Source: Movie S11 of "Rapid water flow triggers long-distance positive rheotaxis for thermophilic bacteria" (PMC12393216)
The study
The authors film single bacteria on glass in a heated flow chamber and test how water flow affects surface motility driven by type IV pili, mainly in the rod-shaped, non-flagellated Thermus thermophilus.

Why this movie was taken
It compares related strains and species of the phylum Deinococcota, each at its optimal growth temperature. Phase contrast, no fluorescent marker. There are 15 labelled strips in three boxes, grouped by cell shape and orientation. Left, yellow: rod-shaped, vertical orientation (T. thermophilus HB8, HC11, HB5002, HB27; T. oshimai; M. hydrothermalis; M. ruber). Upper right: rod-shaped, horizontal orientation (T. thermophilus AK1, TMY; T. aquaticus). Lower right: spherical or short rods (five Deinococcus species). "Vertical" means attached by one pole; "horizontal" means long axis lying near the surface. White arrowheads in the first frame mark vertical cells picked by the authors. Blue arrows: water flow from the right, 40 µm/s. Clock runs 00:00 to 01:00 (1 min). Scale bars 10 µm.

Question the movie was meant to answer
How do cells of each strain behave on the surface under water flow, and does this differ between strains, shapes or orientations?

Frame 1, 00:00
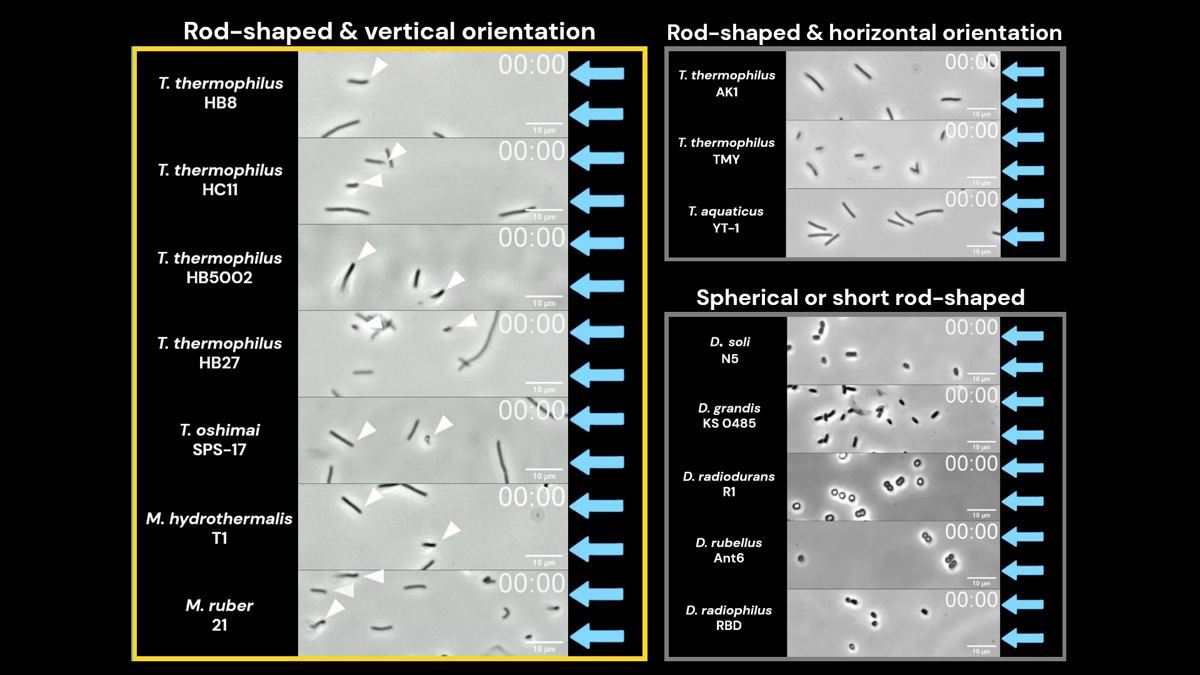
Each cell here is probably a small pulling machine held to glass by type IV pili. In Thermus thermophilus, these pilin filaments are known to emerge at the cell poles. An extension ATPase builds them, their tips stick to a surface, and retraction ATPases such as PilT disassemble them at the base, winching the cell forward. Where the pili sit and how the body is held should therefore set which way the cell can pull. A rod attached by one pole leaves its body free to be swung by drag, whereas a rod lying flat can pull from either end, and a coccus offers little long axis to align. The experiment asks whether these differences change how relatives respond to the same 40 µm/s flow.

At time zero the cells are on or near the glass, and a still frame cannot show who is moving. Some marked rods, in HC11, HB27 and T. oshimai, project as short, compact bodies, as expected if they stand on one pole; others, in HB5002 and M. hydrothermalis, project longer and probably lean. Unmarked long rods and filaments share these strips, so posture varies within a strain. AK1 and T. aquaticus rods show their full length at mixed angles, with no common alignment to flow. Deinococcus cells are mostly single or paired, some probably still joined after division.

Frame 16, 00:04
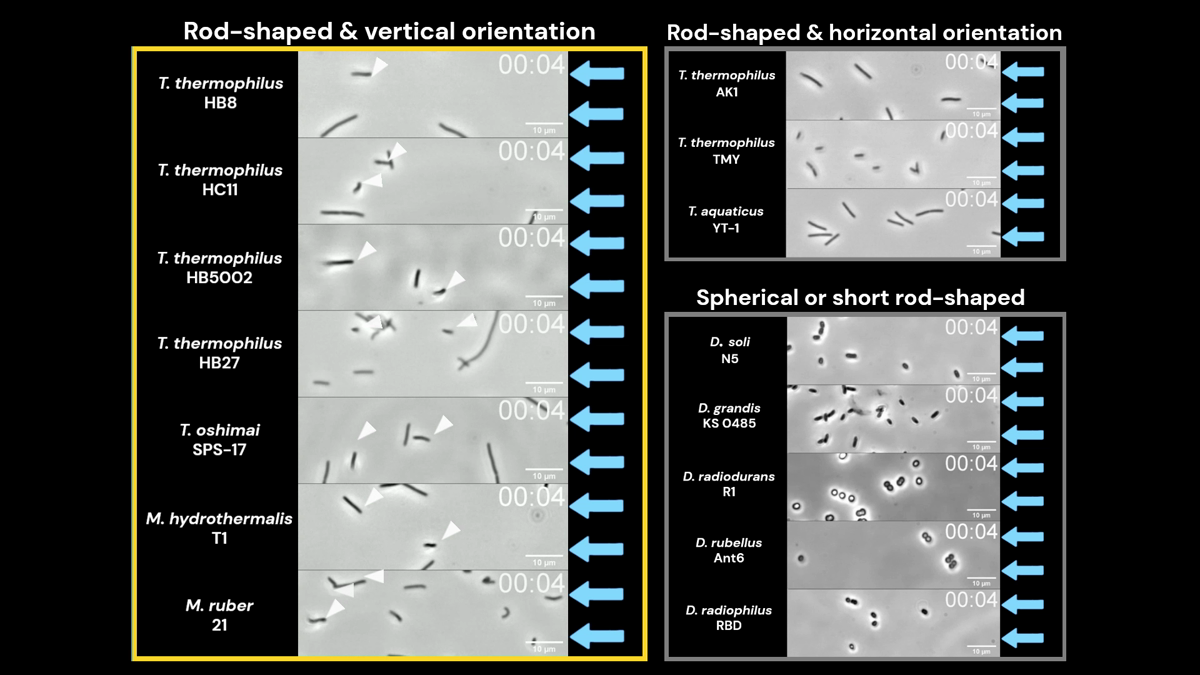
Several vertical rods now show that one pole is the anchor and the rest of the body a lever. The marked HB5002 rod stays across the flow for about 3 s, then swings its free end downstream while its upstream pole holds its place. In T. oshimai, one compact marked body tips downstream into a full-length rod, supporting the earlier guess that it was standing. Drag on the free body probably sets the direction of both turns, with polar pili serving as a tether.

Drag need not be what starts them. The other marked T. oshimai rod pivots through flow alignment and ends across the current, shortened as if its free end lifted, and the second marked HB5002 cell pales to a spot for about a second and returns. Upright T. thermophilus cells are known to flap even in still water, which is attributed to unequal pilus retractions (PMC12024867), so shifting pulls are a likely cause here.

An unmarked M. ruber rod turns and shifts upstream, while HB8 moves mainly across the flow. Most horizontal rods and Deinococcus hardly move, but one AK1 rod slips about 1 µm downstream.

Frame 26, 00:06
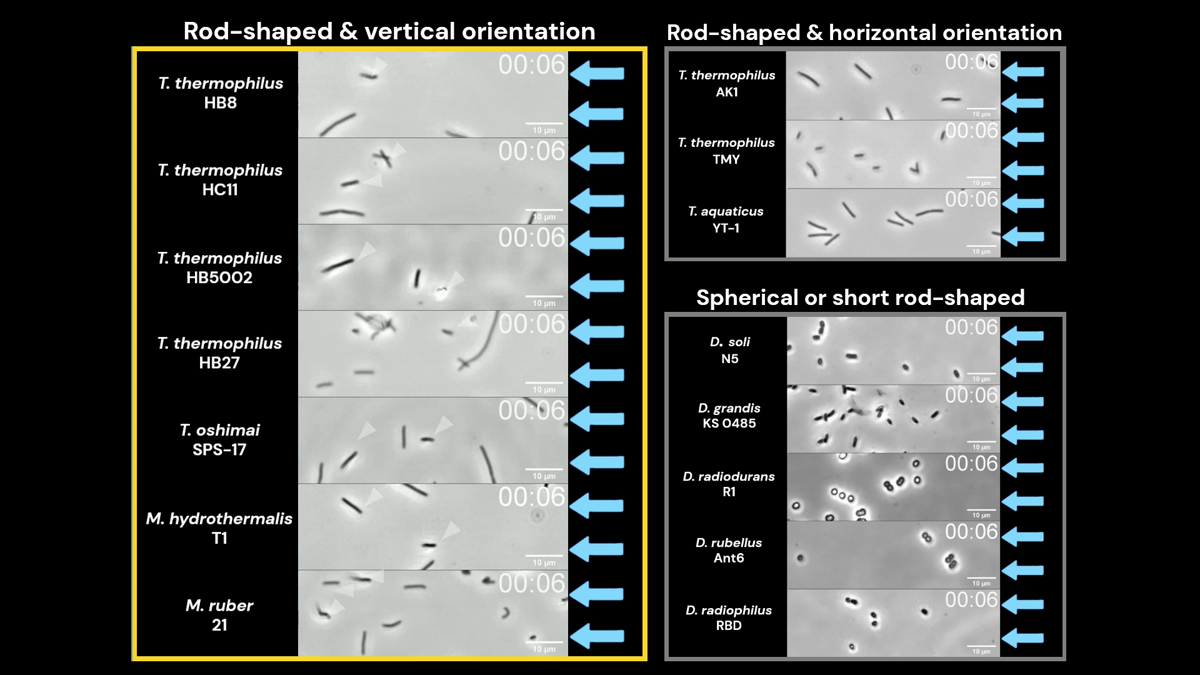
Polar anchoring now looks reversible in posture: a rod can be laid down along the flow, then lift again without being lost. In HC11 the lower marked body, which has already lengthened and shortened once, extends downstream while its upstream end stays within about 1 µm. The left marked T. oshimai rod swings and lengthens the same way, as drag on a tethered lever predicts. One marked HB5002 cell does the reverse, shrinking abruptly to a small, pale spot, probably because its body rises toward end-on and leaves focus; detachment is less likely, since something stays at that site.

Net upstream travel also begins. The marked HB8 rod advances about 2 µm against the current, M. ruber rods shift upstream as a touching pair separates, and the right marked T. oshimai cell gains about 1 µm. Drag cannot push cells this way, so pili at the upstream pole are probably retracting. Unmarked T. oshimai rods slip slightly downstream, and one AK1 rod slips another 1 µm, so lying flat does not guarantee a firm hold. The M. hydrothermalis, other horizontal and Deinococcus cells stay nearly fixed.

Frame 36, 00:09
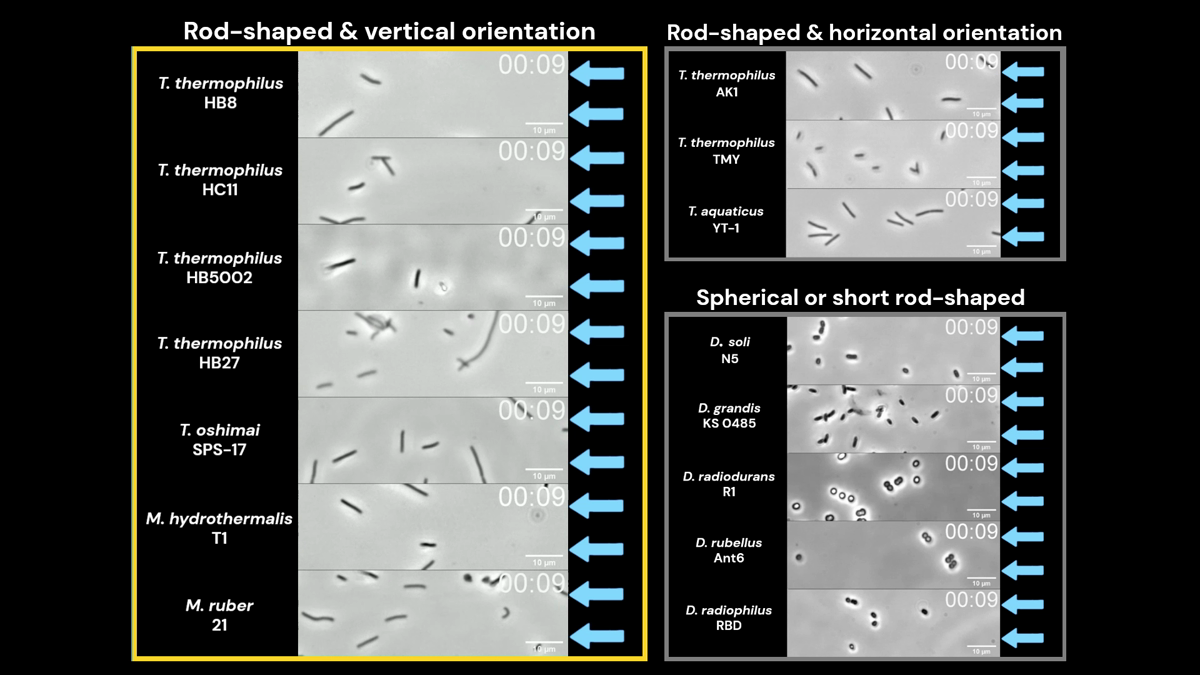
Laying down and rearing up now look like alternating states of a one-pole tether, at least in T. oshimai and M. ruber. The left marked T. oshimai rod holds its upstream pole still while its free end swings into line with the flow, then partly out again, like a weathervane. Its marked neighbour shortens, turns across the flow, then lies out again with its upstream tip about 1 µm farther upstream. A marked M. ruber rod goes from foreshortened to full length within about a second.

Upstream steps continue: the lower HC11 rod and an upper M. ruber pair gain roughly 2 µm, and the trailing rod of that pair shrinks toward end-on partway. Retraction at the upstream pole probably makes the gain, with drag choosing which pole leads. Unmarked T. oshimai rods lying across the current slip downstream, a long one by 2 µm or more, perhaps from weaker grip.

The AK1 rod that had been slipping stops by about 00:08 and turns steeper in place, so its surface contacts are changing too. The other horizontal rods and most Deinococcus stay put, without visible pulling.

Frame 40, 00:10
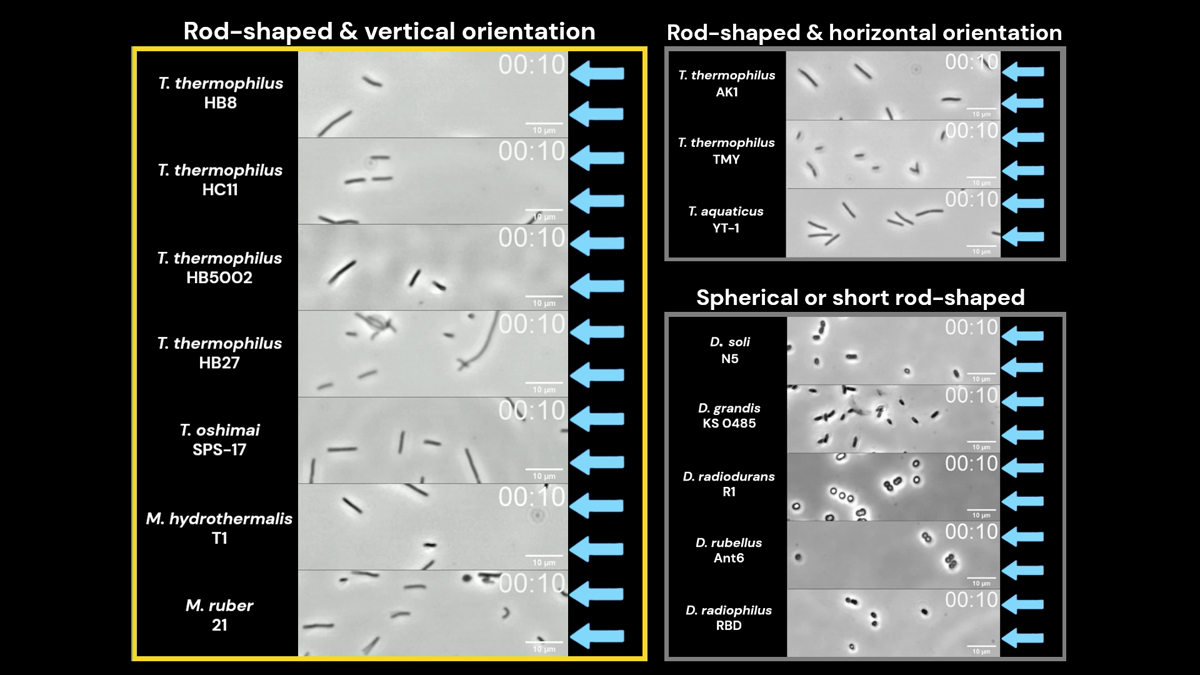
HC11 rods probably lose one contact and keep another, which lets drag swing them into line. The two touching rods part within about a second. The slanted one keeps its upstream pole roughly in place while its downstream end swings free, and the lower marked body extends, so all three now lie along the flow. The left marked T. oshimai rod does the same about a nearly fixed upstream pole.

The pale HB5002 spot is again a short dark rod, so that cell had most likely reared up rather than detached. Drag is not the only influence: the left HB5002 rod pivots about its upstream pole but turns away from flow alignment, probably through shifting pilus contacts or uneven flow near the wall.

In M. ruber, one upper rod lengthens downstream while its neighbour stays compact, and a central rod shortens and gains about 1 µm upstream, consistent with retraction at its leading pole. Horizontal rods and Deinococcus hold position; one D. soli cell pales in place, perhaps from a small change in height.

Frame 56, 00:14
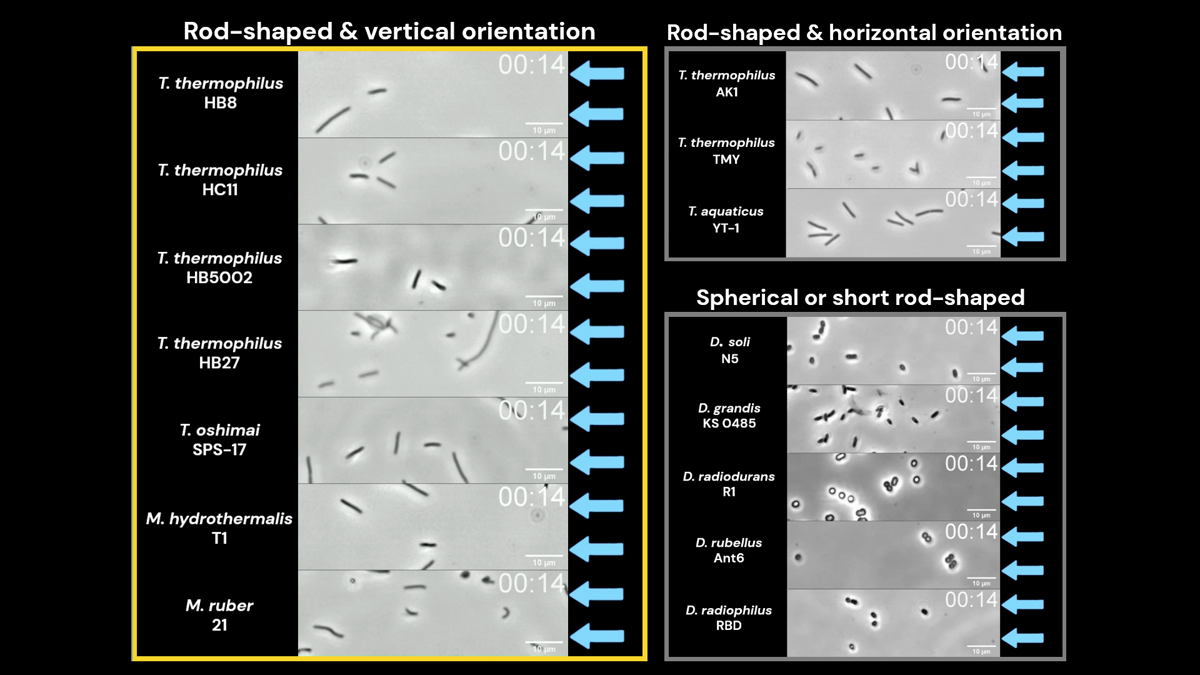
Flow alignment now looks temporary: pivoting and rearing keep undoing what drag sets up. The left HB5002 rod first steepens across the flow, then swings fully into line within 1–2 s while its upstream pole stays put, as drag on a tethered lever predicts. The left marked T. oshimai rod does the opposite, pivoting out of line and then foreshortening, with its upstream end nearly 2 µm farther upstream. Its marked neighbour contracts to a compact body, then lies flat again almost where it began, so one rear-and-fall cycle need not bring progress.

HC11 rods splay apart while their upstream ends gain 1–2 µm. Several M. ruber cells gain about 2 µm, including one that alternates between pale spot and dark body. Pilus retraction at the upstream pole probably drives these gains. Holding can also fail: a lower M. ruber rod that had lain along the flow turns into a blurred streak downstream at 00:13 and is gone a second later, probably torn off its anchor.

Long T. oshimai rods still slip downstream, as do two D. soli cells, one darkening again. An AK1 rod at the strip edge slowly turns steeper. The other horizontal rods, M. hydrothermalis and most Deinococcus hold.

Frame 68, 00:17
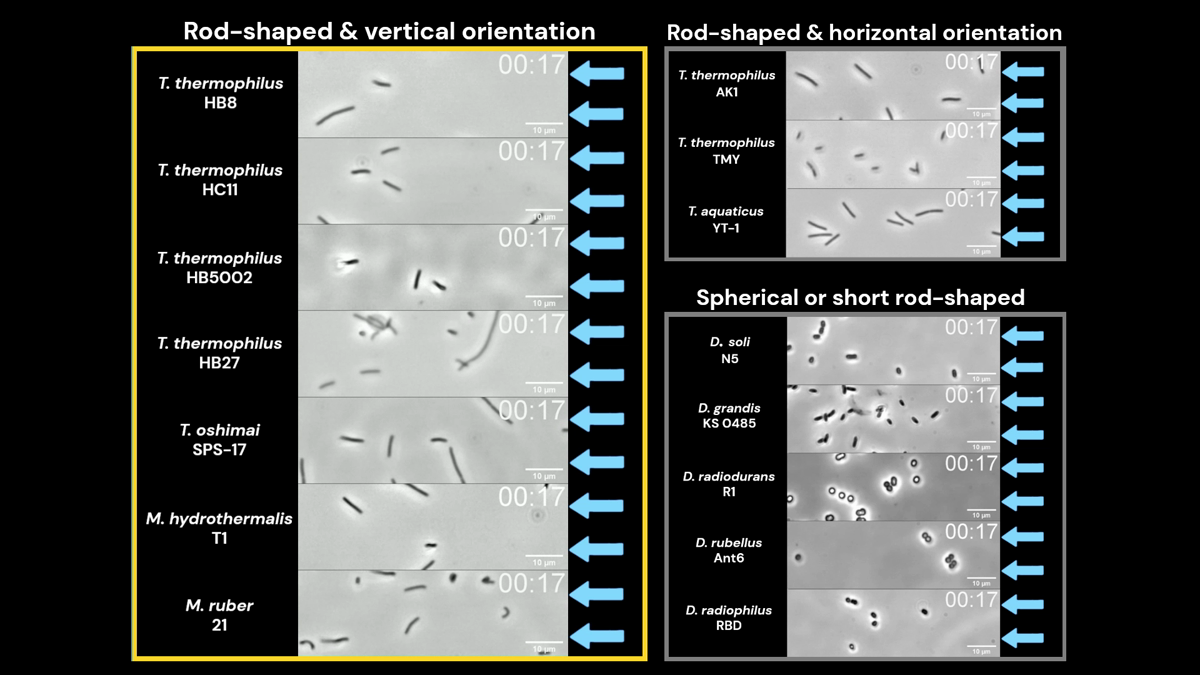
Cells that hold by one pole keep changing posture but tend to step upstream, as repeated retraction and re-anchoring of polar pili would predict. M. ruber shows the cycle best. An upper-left cell goes from a pale end-on spot to a rod lying downstream within about a second, then stands compact again, about 1.5 µm farther upstream. A central cell steepens across the flow, rears to a pale spot, and falls back as a tilted rod.

In T. oshimai, the left marked rod swings through the flow line and extends about a nearly fixed upstream pole; its neighbour contracts, turns and lies flat again, nearly 2 µm upstream. This cycle, unlike the last, brought progress. HB8, HC11 and a compact HB27 cell gain 1–2 µm, while the left HB5002 rod foreshortens toward its held upstream pole.

Not every M. ruber cell climbs: a dark, compact one drops almost 3 µm downstream within about a second. Long T. oshimai rods slip downstream too. Most horizontal rods stay put, though the AK1 rod at the strip edge keeps turning toward perpendicular to the flow. Most Deinococcus hold, although one D. soli and one D. radiodurans cell slip about 1–2 µm downstream.

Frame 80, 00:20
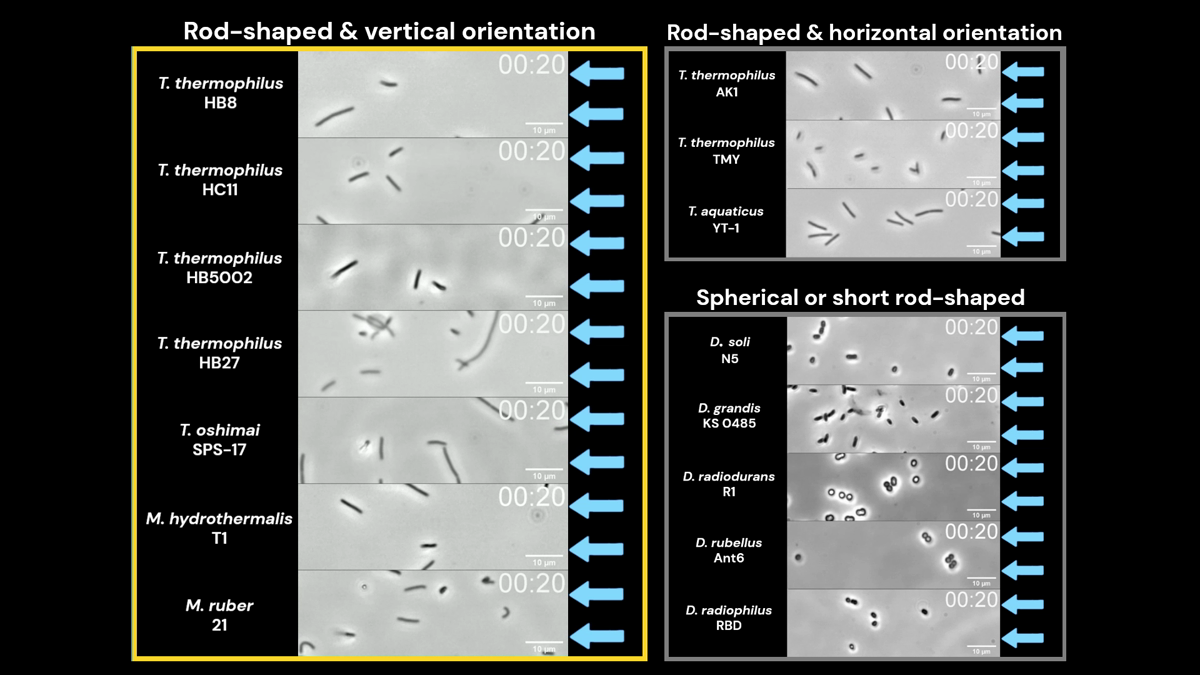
A rod tethered at its upstream pole can move its body against drag while the anchor holds. The left marked T. oshimai rod leaves flow alignment, steepens for about 2 s, then abruptly becomes a pale spot beside its former upstream end. It has probably reared end-on: a slow pivot followed by a fast lift suggests that contacts along the body let go while those at one pole held. The left HB5002 rod does the reverse, swinging out from its foreshortened pose to full length about a nearly fixed upstream pole.

Two HC11 rods steepen across the flow, while a central M. ruber rod swings into line with it. HB8 gains nearly 2 µm upstream, and a lower M. ruber rod about as much while foreshortening, consistent with continued retraction at the leading pole. The T. oshimai rods lying across the current slip downstream at roughly 0.5 µm/s, so not every attachment resists drag.

Most horizontal rods remain still, but an AK1 rod at the strip edge has turned across the flow, a slow rotation that drag alone would not favour. Two D. soli cells slip 1–2 µm downstream. In the authors' no-flow film a D. soli cell wanders several micrometres by itself, so this creep may be active movement biased by drag as much as weak hold.

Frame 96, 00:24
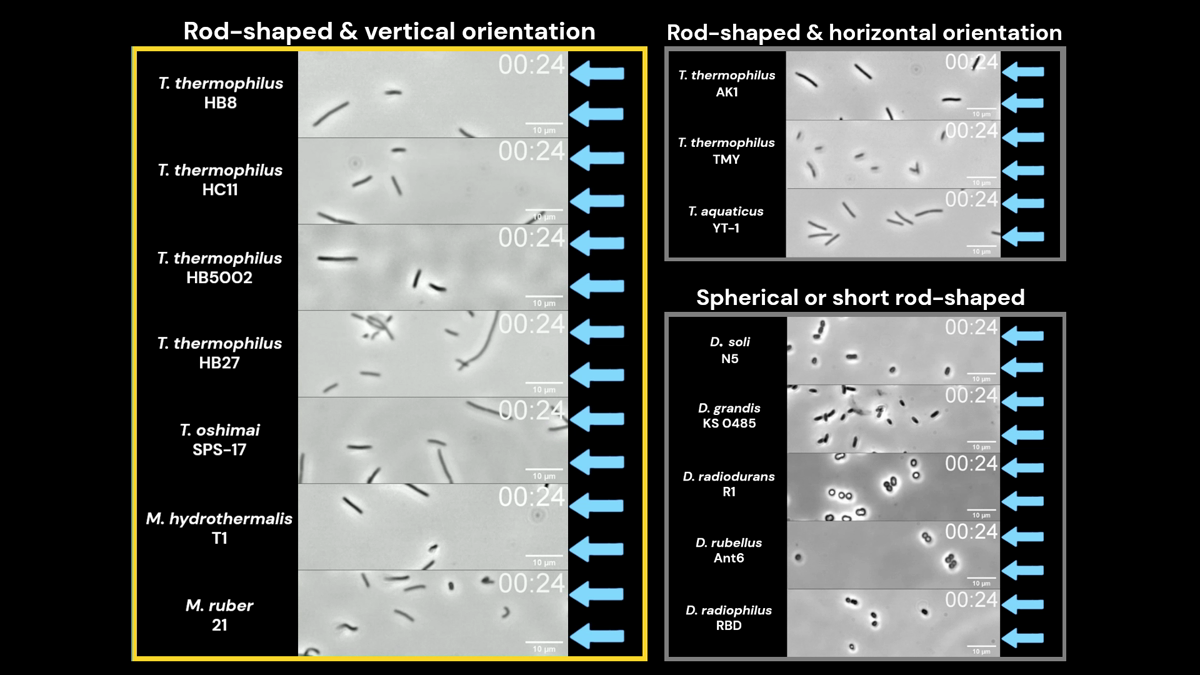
Rods reared on one pole fall back downstream from a pole that stays put, so the upstream attachment apparently survives the lift. The pale T. oshimai spot becomes a full-length rod within about a second, its upstream end where the spot was, which supports rearing over detachment; it then shortens toward that held end. The left HB5002 rod stays slanted for about 3 s, then swings abruptly into line about its upstream pole, as if a secondary contact gave way to drag.

A T. oshimai rod about 7 µm long that had slipped broadside at about 0.4 µm/s changes state: it shortens by about a third at 00:22, then moves several micrometres across the flow, probably because most of its contacts let go and one end lifts.

M. hydrothermalis, quiet until now, joins in: its lower rod lies along the flow, then abruptly turns and foreshortens near its upstream end, while its neighbours hold. In HB27 a compact cell shrinks to a spot and tips out again.

HB8 and HC11 rods gain about 1 µm upstream and two M. ruber cells about 2 µm, probably by continued pilus retraction. Apart from the AK1 rod at the strip edge, which turns past perpendicular, horizontal rods stay put, as do most Deinococcus; one D. soli cell slips about 1 µm downstream.

